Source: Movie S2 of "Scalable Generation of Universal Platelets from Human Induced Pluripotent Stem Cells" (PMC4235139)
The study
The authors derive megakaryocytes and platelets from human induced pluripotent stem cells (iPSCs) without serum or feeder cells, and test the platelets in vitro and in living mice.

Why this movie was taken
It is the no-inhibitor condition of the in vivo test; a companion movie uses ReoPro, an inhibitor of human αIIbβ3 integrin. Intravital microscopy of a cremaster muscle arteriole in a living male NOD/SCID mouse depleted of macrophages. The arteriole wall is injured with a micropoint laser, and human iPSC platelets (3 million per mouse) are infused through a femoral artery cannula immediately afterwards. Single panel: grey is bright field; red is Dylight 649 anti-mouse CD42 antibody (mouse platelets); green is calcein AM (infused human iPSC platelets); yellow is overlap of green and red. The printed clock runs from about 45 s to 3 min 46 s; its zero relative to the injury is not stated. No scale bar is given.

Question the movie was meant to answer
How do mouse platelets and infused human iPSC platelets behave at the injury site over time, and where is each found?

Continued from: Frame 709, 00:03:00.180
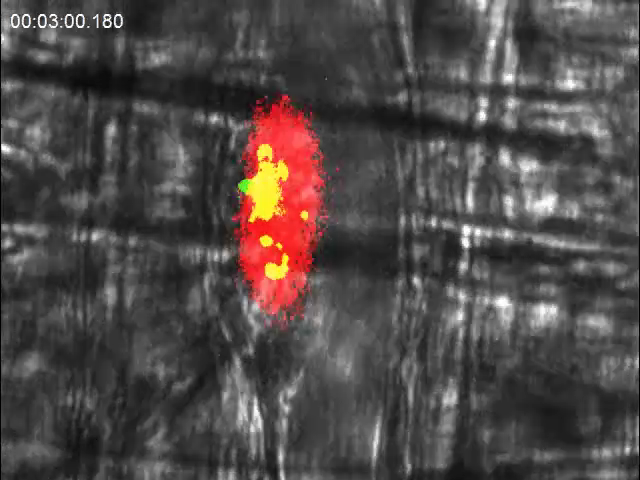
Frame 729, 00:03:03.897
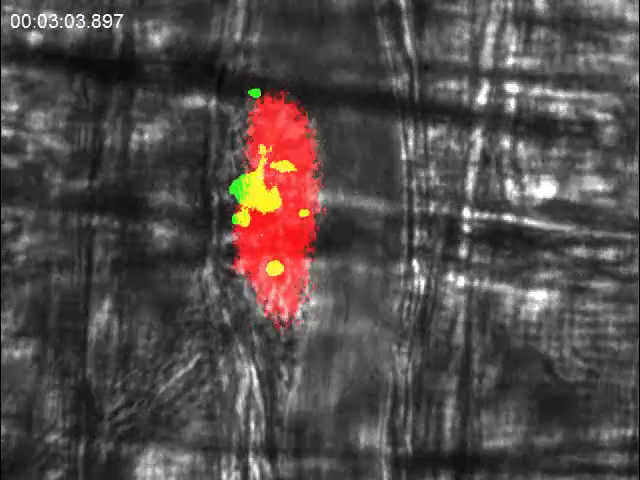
The plug keeps its size over these seconds, and the human iPSC platelets keep their main attachment sites. CD42 area is almost unchanged between 3:00.2 and 3:03.9 and its length recovers slightly as the focus shifts, so the withdrawal has slowed or paused, and part of the last apparent shortening was probably optical.

The human aggregate stays nearly unchanged until 3:02.0. Within the next 0.4 s its CD42-free part against the wall enlarges, a small body appears beside it toward the branch, and another appears at the tip. The branchward cluster simplifies to one round body at the same site. Several places change at once as the surrounding tissue changes appearance, and the result closely matches the layout present until 2:59. Platelets coming back into focus explain this far better than simultaneous capture and loss.

The restored arrangement then holds for 1.5 s. Return of the wall-anchored group, the branchward body and the tip body to the same sites favours firm adhesion, probably through αIIbβ3-fibrinogen bonds. The far lumen stays open.

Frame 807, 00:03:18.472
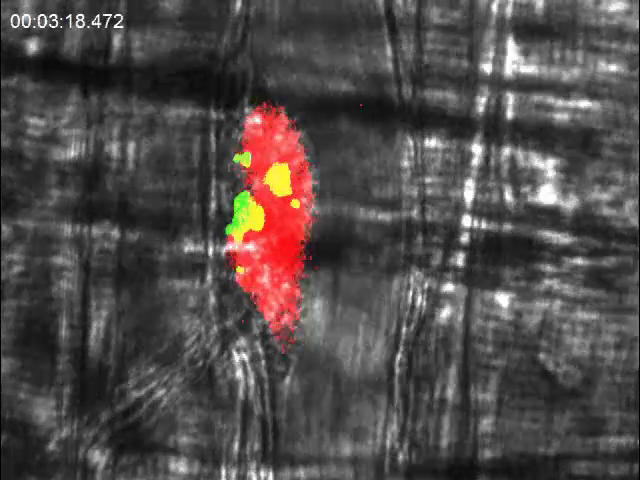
The human iPSC platelets stay lodged in the plug while its mouse part recedes a little. CD42 area falls by about 8% in 15 s, mainly by narrowing; a sparse taper toward the branch lengthens at the end, too little to establish recruitment.

The human aggregate switches between two layouts. At about 3:09.5-3:10.2 the compact branchward body dwindles and a large body shows inside the mouse mass toward the tip and lumen; by 3:11.4 the earlier layout is back; from about 3:12.9 the large body shows again and the branchward one is gone, with a smaller body along the wall side. The surrounding tissue changes each time, and a large body occupied the same place at 2:48-2:52. Such reversals fit platelets lodged at different depths much better than migration or simultaneous loss and capture. The large body then holds for over 5 s and the wall-anchored group persists throughout, consistent with αIIbβ3-fibrinogen anchorage.

The CD42-free body at the tip dwindles from about 3:09 and is gone by 3:18.5; shedding, dye fading or defocus could each explain this. The far lumen stays open.

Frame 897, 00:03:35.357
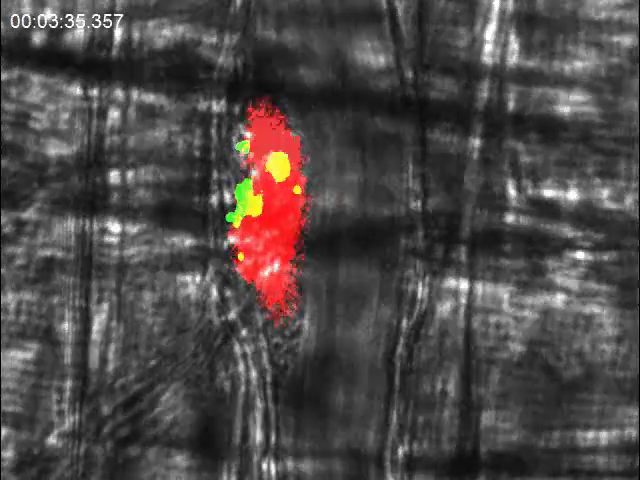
Human iPSC platelets stay at their sites while the mouse part of the plug continues to recede slowly, and newcomers seen nearby do not stick. The wall-anchored group and the large body within the mouse mass keep their places for 17 s; the smaller bodies at the lumen edge and along the wall drop out at times but return to the same sites, as focus would cause. All shift with the muscle and their spacing hardly changes, so the part of the plug that holds them is neither contracting nor sliding visibly. The large body has now been in view for about 22 s, as αIIbβ3-fibrinogen bonds would allow.

CD42 area meanwhile falls by about 14%, partly because the sparse taper toward the branch retreats by 3:21.1 and then by gradual narrowing. Loss of loose outer mouse platelets would fit, since the human landmarks do not draw together; label fading could add to it.

A small calcein body near the branch at 3:20.4-3:21.1 and a larger, elongated one beyond the tip at 3:27.0 are each gone within 3 s. No persistent loss from the plug matches them, so they are more likely circulating platelets or small aggregates than shed pieces. Declining agonist levels at the plug's surface might explain poor capture. The far lumen stays open.

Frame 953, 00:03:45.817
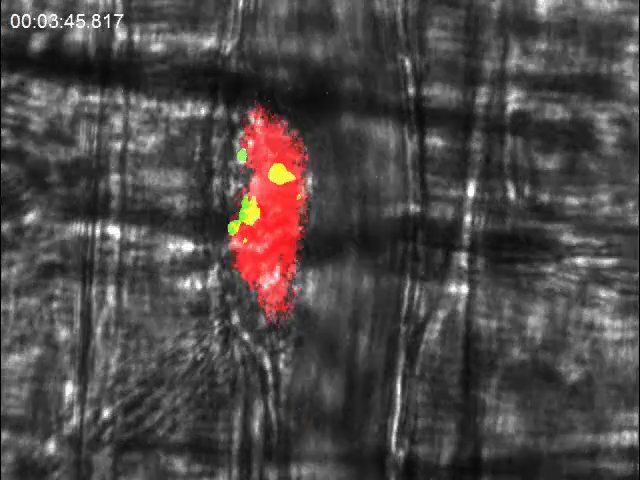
The plug ends the record small and non-occlusive: mouse platelets make up most of it, and human iPSC platelets stay anchored at a few sites. CD42 area falls only about 4% over these 10 s, so recruitment and loss now nearly balance. The large human body moves only with the muscle and has now been in view for about 33 s. The wall-anchored group persists too, with calcein seen recurrently at its site since 1:15.

The smaller human bodies are less secure. Those at the lumen edge and branchward flank dwindle to traces or disappear by 3:39. The one along the wall toward the tip vanishes at about 3:39.4, while another shows beside the large body from about 3:40 to 3:41; the wall body then returns, and traces of the others are seen again at the end. Defocus fits that reversal; shedding or dye fading could explain the dwindling. A streak of calcein along the opposite wall at about 3:41 is gone at the next view, so human platelets still circulate without sticking to uninjured endothelium.

Lasting attachment fits αIIbβ3-fibrinogen bonds, but this condition alone cannot show dependence on them. The far lumen stays open.

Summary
Vessel injury generates thrombin; platelets from the blood then adhere and crosslink through αIIbβ3 and fibrinogen. At 0:45 neither platelet type had accumulated. Human iPSC platelets passed through from 0:54, and by about 1:13 an unlabelled swelling already bulged from the wall. Human platelets lodged beside it from 1:14-1:15. Mouse platelets became detectable from 1:16-1:18, formed two masses by 1:25 and joined them by 1:43. The plug grew steadily to a peak near 2:09, probably through ADP and thromboxane recruitment. From 2:09 to 2:33 the mouse mass crept along the vessel by about a sixth of its length, while the wall-anchored human group (followed to 2:29.6) stayed put.

The plug then regressed: CD42 signal lost about half its peak area by 3:46, and between 2:20 and 3:46 about 15% of its length and 40% of its width, almost all on the lumen side, slowing toward the end. Flow texture filled the vacated strip, so the withdrawal is real and not only label fading. Growth, shrinkage and stabilisation is the usual course of non-occlusive thrombi in this model (PMC13004377). The far lumen stayed open throughout.

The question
Mouse platelets build most of the plug: they accumulate rapidly, merge, peak and recede. Fewer human platelets join, at the wall-side edge (1:15 onward), tip (1:41), interior (from about 1:34, most in 2:02-3:46) and lumen edge (2:17-2:30). Calcein typically covers 9-16% of the plug from 1:40 on, usually as three to six separable bodies. Some hold against flow for tens of seconds, so human platelets are incorporated and not merely passing. Overlap in projection cannot prove contact, and alternating focus makes many apparent arrivals and losses uncertain.

In the ReoPro movie mouse platelets still form a plug that grows and then shrinks by over a third, but usually no more than one human body is attached and calcein covers at most about 2%. This supports a need for human αIIbβ3 in incorporation, with the limits of one injury per condition, a smaller plug and unmatched delivery.

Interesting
1. Human platelets lodged before CD42 was clearly detectable, but a swelling already deflected blood, so they probably did not start the plug (moderate confidence). How they first attach is open: human VWF's A1 domain binds mouse GPIb poorly (PMC4876317), and whether the reverse pairing, used here, is also weak was not established. Test with receptor blockers, human-compatible VWF and equally bright labels.

2. Human platelets persisted best at the wall side and interior, while many lumen-edge bodies disappeared, though one held for nearly 13 s. This could reflect a strongly activated core and a loose shell (moderate confidence in the pattern, low in the cause). Test with fast three-dimensional imaging of P-selectin and fibrin.

3. The mouse plug withdrew while the spacing of embedded human platelets hardly changed, in the ten-second spans where they could be followed. That favours loss of outer platelets over uniform contraction (moderate confidence in withdrawal, low in mechanism). Regression also occurs with ReoPro, so it does not depend on many human platelets joining. Test with volumetric imaging, downstream embolus counts and myosin-deficient platelets.

